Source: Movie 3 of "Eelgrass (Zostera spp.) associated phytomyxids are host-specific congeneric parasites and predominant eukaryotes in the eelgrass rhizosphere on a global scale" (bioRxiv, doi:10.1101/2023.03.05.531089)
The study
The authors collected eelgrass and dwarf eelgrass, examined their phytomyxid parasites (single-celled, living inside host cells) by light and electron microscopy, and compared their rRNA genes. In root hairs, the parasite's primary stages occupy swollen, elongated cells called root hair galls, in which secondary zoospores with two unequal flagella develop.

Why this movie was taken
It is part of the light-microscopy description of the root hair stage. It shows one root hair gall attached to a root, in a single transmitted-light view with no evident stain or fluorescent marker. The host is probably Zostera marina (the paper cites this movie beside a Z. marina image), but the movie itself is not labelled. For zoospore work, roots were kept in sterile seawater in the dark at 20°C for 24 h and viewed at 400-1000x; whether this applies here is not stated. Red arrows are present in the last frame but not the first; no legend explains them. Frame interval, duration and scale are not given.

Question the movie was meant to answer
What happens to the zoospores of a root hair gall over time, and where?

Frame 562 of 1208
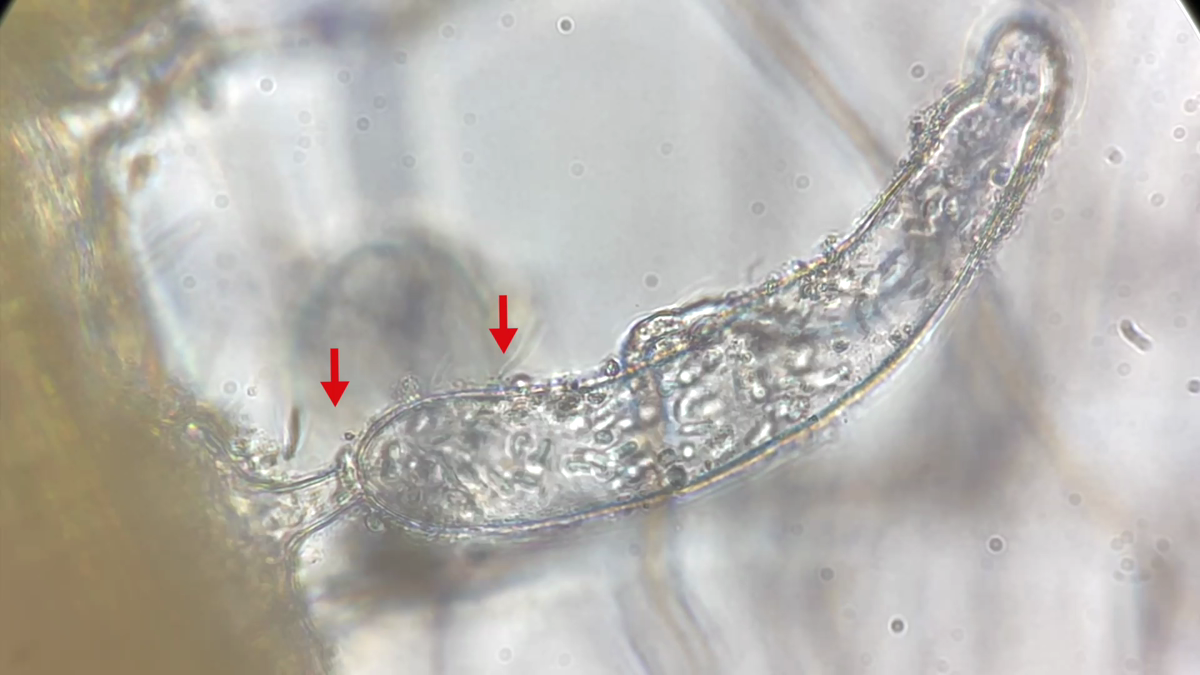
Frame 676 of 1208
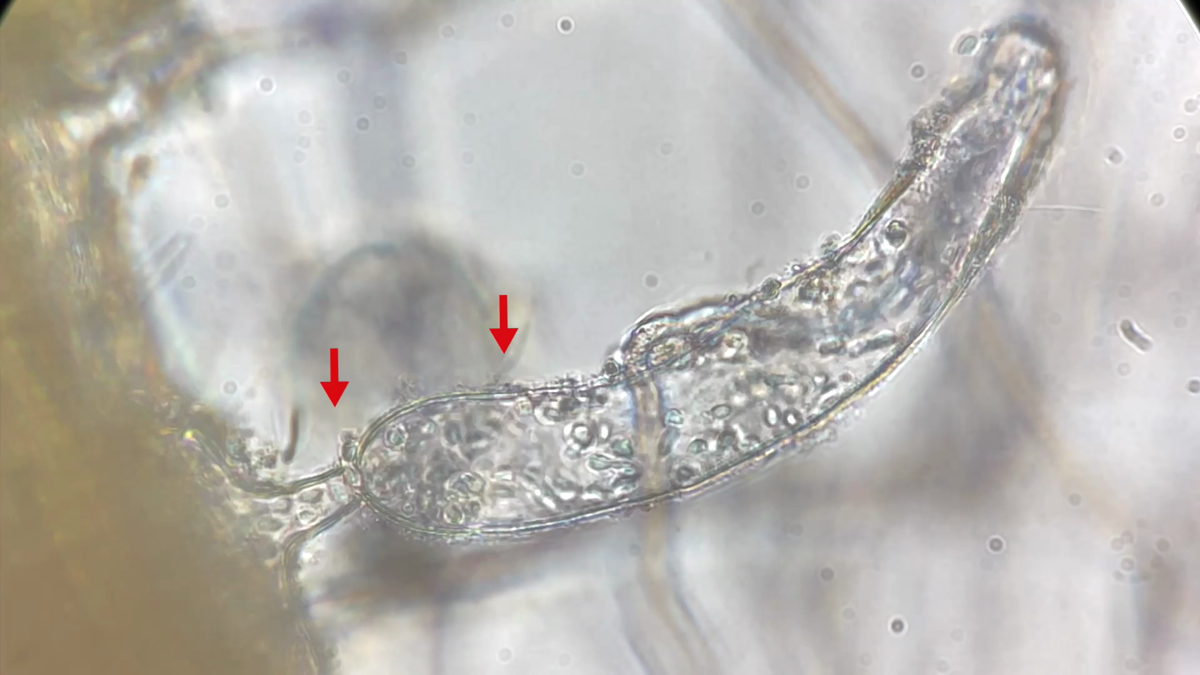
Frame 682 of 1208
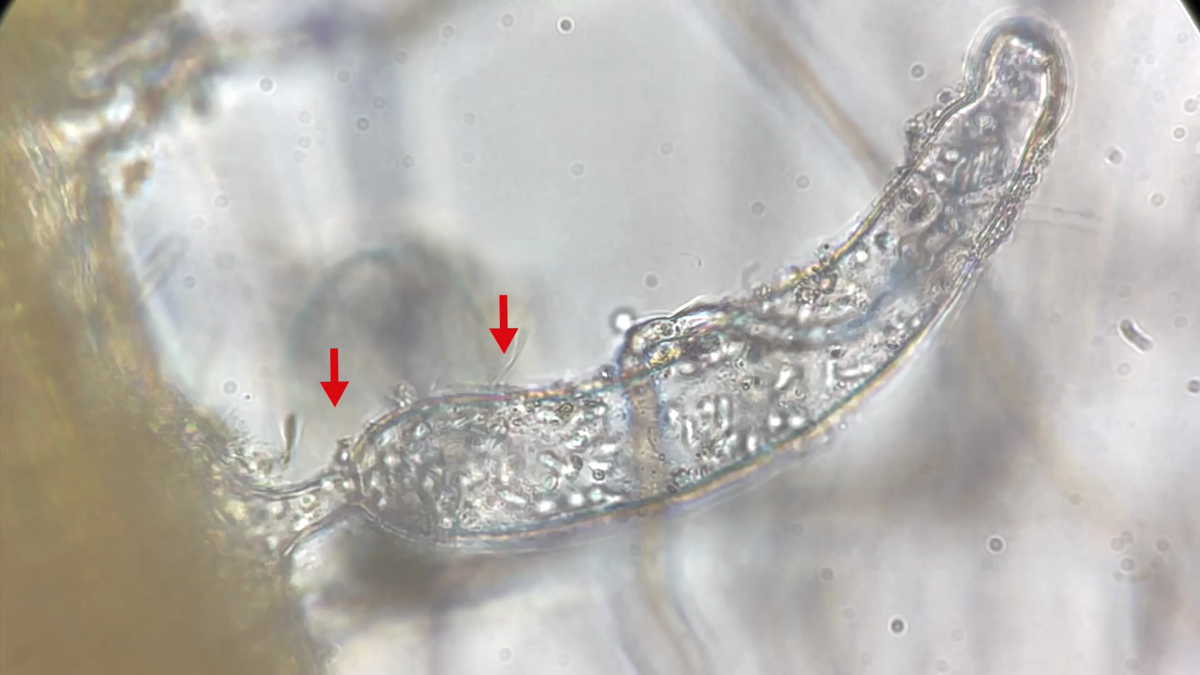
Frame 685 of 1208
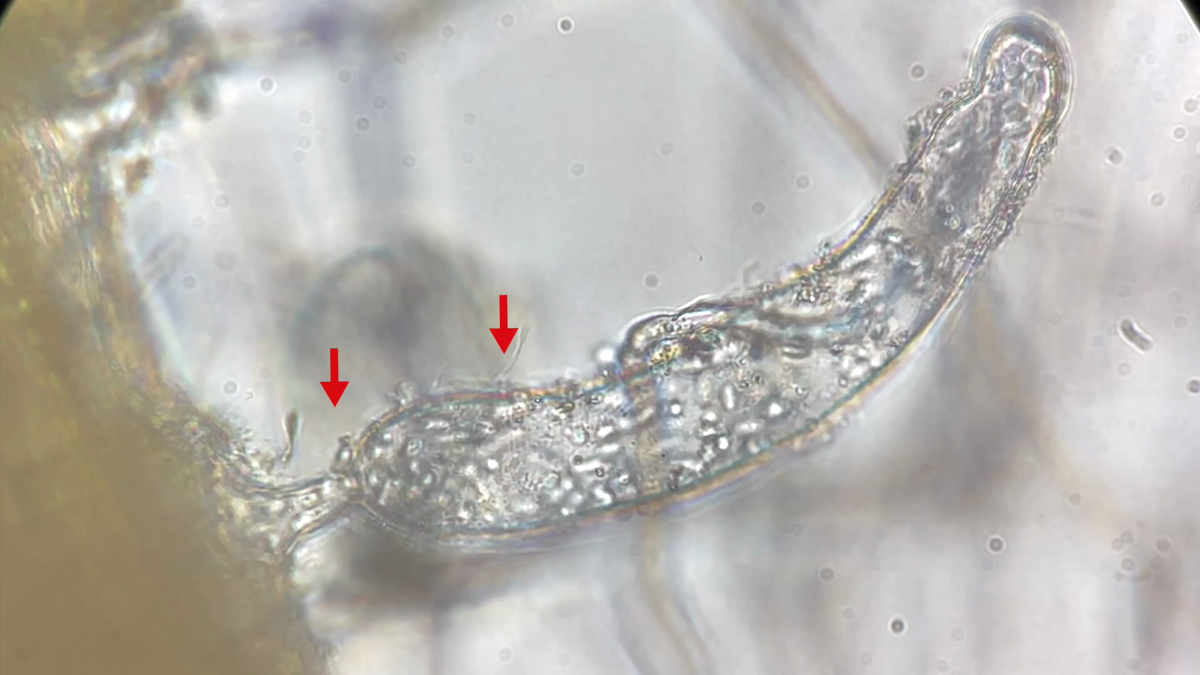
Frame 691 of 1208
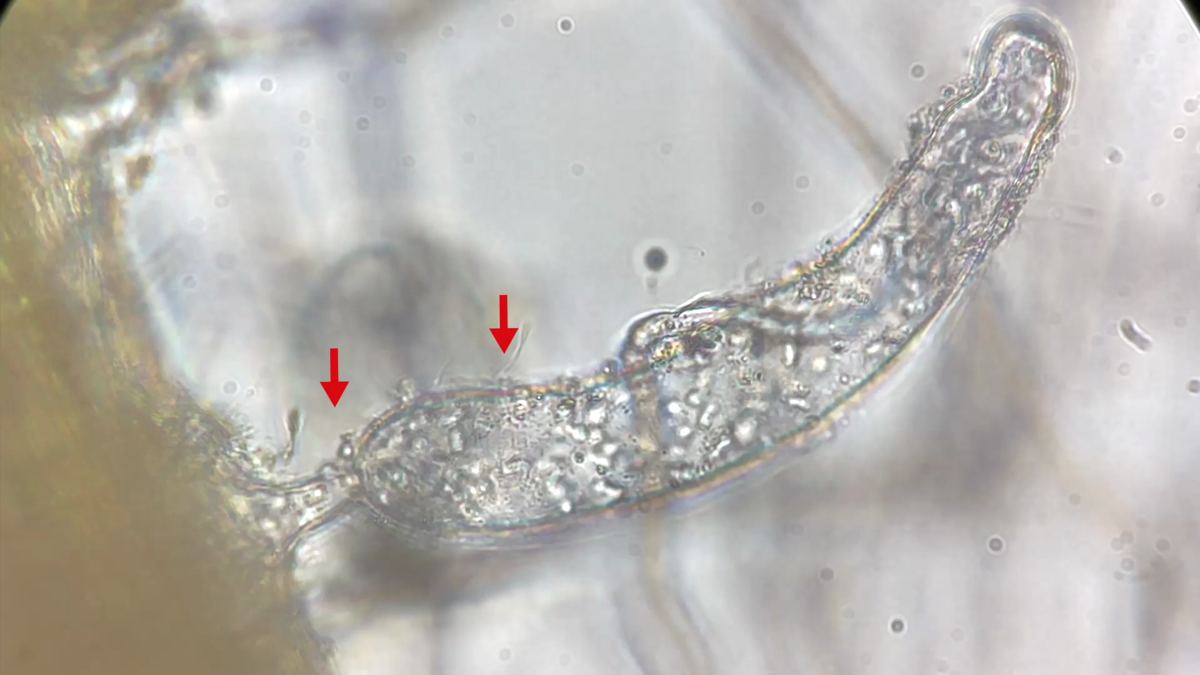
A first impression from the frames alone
Zoospores squeeze singly through a pore narrower than themselves, forming a dumbbell with its waist in the wall. Seen: at about frames 499-526, 715-730 and 1045-1090 a body rests on the inner face, a bright thread crosses the wall, and a cap grows outside at the same point while the inner part shrinks. The outer cell later rocks and leaves (about frames 610, 815 and 1150). An earlier exit at about frames 148-260 looks the same. Inference: a deformable cell is being drawn through a tight opening in an intact wall, which is not a burst. A settling epibiont would not have an inner part that shrinks in step.

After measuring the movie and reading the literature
Parasite swimmers squeeze through a tiny wall hole
In one eelgrass root-hair gall, five swimming parasite cells were seen to emerge through the same narrow hole in the wall, each bright on both sides of the wall and thin within it, as if squeezing through a gap smaller than the cell.

Not tested, and needed: whether the inner and outer bodies are one membrane-continuous cell (optical sections, membrane dye), and the width of this pore by electron microscopy. Only one gall was available.

Secondary zoospores of the eelgrass phytomyxid swarm inside a swollen root hair. The first reader claimed that at the flank arrow they pass out singly through a pore narrower than themselves, forming a dumbbell. As a description this holds. A bright body sits at the inner face of the wall, a cap appears directly outside, the inner part shrinks as the cap grows, and the outer cell rocks and leaves. Six cells departed from one spot, and five of the six were seen emerging. Kymographs show an inner trailing edge rising as the outer edge advances in four of five.

The measurements are not unanimous. Inner brightness opposes outer signal strongly in three of five emergences (r about -0.9) and not in two (-0.07, -0.17), where other zoospores crowd the inner window. Empty windows are moderately negative too (-0.61, -0.49), with small signals. One control position reached -0.82 in one event with little outer change, and 1.1% of mispaired windows match the pore. The bright core narrows from about 5-7.5 pixels outside to about 2-3 in the wall, but the empty pore carries a line of the same width, so the waist may be the channel rather than the cell. Around frames 240-262 another body already waits inside, so strict single file is not resolved there.

Deformation through a narrow hole remains the best account, at about 90%. The paper's electron micrograph of another Z. marina gall shows discrete round holes, one on the flank and one near the stalk. By eye the larger is about 1 µm across, dried; live zoospores are 5.77 µm long. The driving force is untested: flagellar pulling, amoeboid movement and gall pressure all remain possible. The wall has a lasting opening and is not torn.

Novelty is small. The paper states that zoospores leave through small apertures and cites this movie, and 'exit pores' is already in a title on a related phytomyxid in the reference list of PMC10953367. What I did not find stated is the shape change. That the pore meters release is not supported: it stood empty for long stretches while zoospores swarmed inside. The other three movies show no exit in the frames sampled.

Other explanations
1. Different inner and outer cells at different depths, or a waiting cell behind the exiting one (about 7% as the main account; likely contributes around frames 240-262). For: single focal plane, crowding, 2 of 5 index failures. Against: trailing edge reaching the wall as the cap grows in 4 of 5.
2. Epibiont or returning zoospore settling (under 1%). Against: cap grows from the wall outward in 5 of 5, and the cell then leaves; no entry seen.
3. The thread is an optical line of the channel (partly true). It does not explain the paired growing and shrinking lobes.
4. Burst or torn wall (under 2%). Against: one body at a time, empty line width unchanged at 2.1-2.8 px at y 390-394.

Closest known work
Nearest: the source preprint 10.1101/2023.03.05.531089 (opened), same movie, same exit through small apertures. Left as new: only the shape change during passage and its measurement, in one gall.
PMC10953367 (opened by keyword): says phytomyxid sporangia release flagellated zoospores; its reference list has Clay & Walsh 1997 on Spongospora subterranea f. sp. nasturtii 'exit pores'. That paper was not opened, so whether it describes squeezing is unknown.
PMC9543377 (opened by keyword): no exit description in the passages found.
PMC5673062 (opened by keyword): no match for exit, release, discharge or opening.
From memory, untested: wall-less zoospores of chytrids and oomycetes constrict when passing narrow discharge pores.

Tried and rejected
Automatic sizing of free zoospores gave 19 inconsistent detections (streaks, defocus), so no free-cell width or pixel scale is claimed. The in-step index failed in 2 of 5 emergences and is moderately negative in empty windows. First crops missed the outer side of the wall. Left-arrow pore and other active rim spots not resolved. Eight literature searches found no description of squeezing at a phytomyxid exit pore, but they match titles and abstracts only. My earlier idea that pore size meters release is withdrawn to 'untested', because of the long empty intervals.

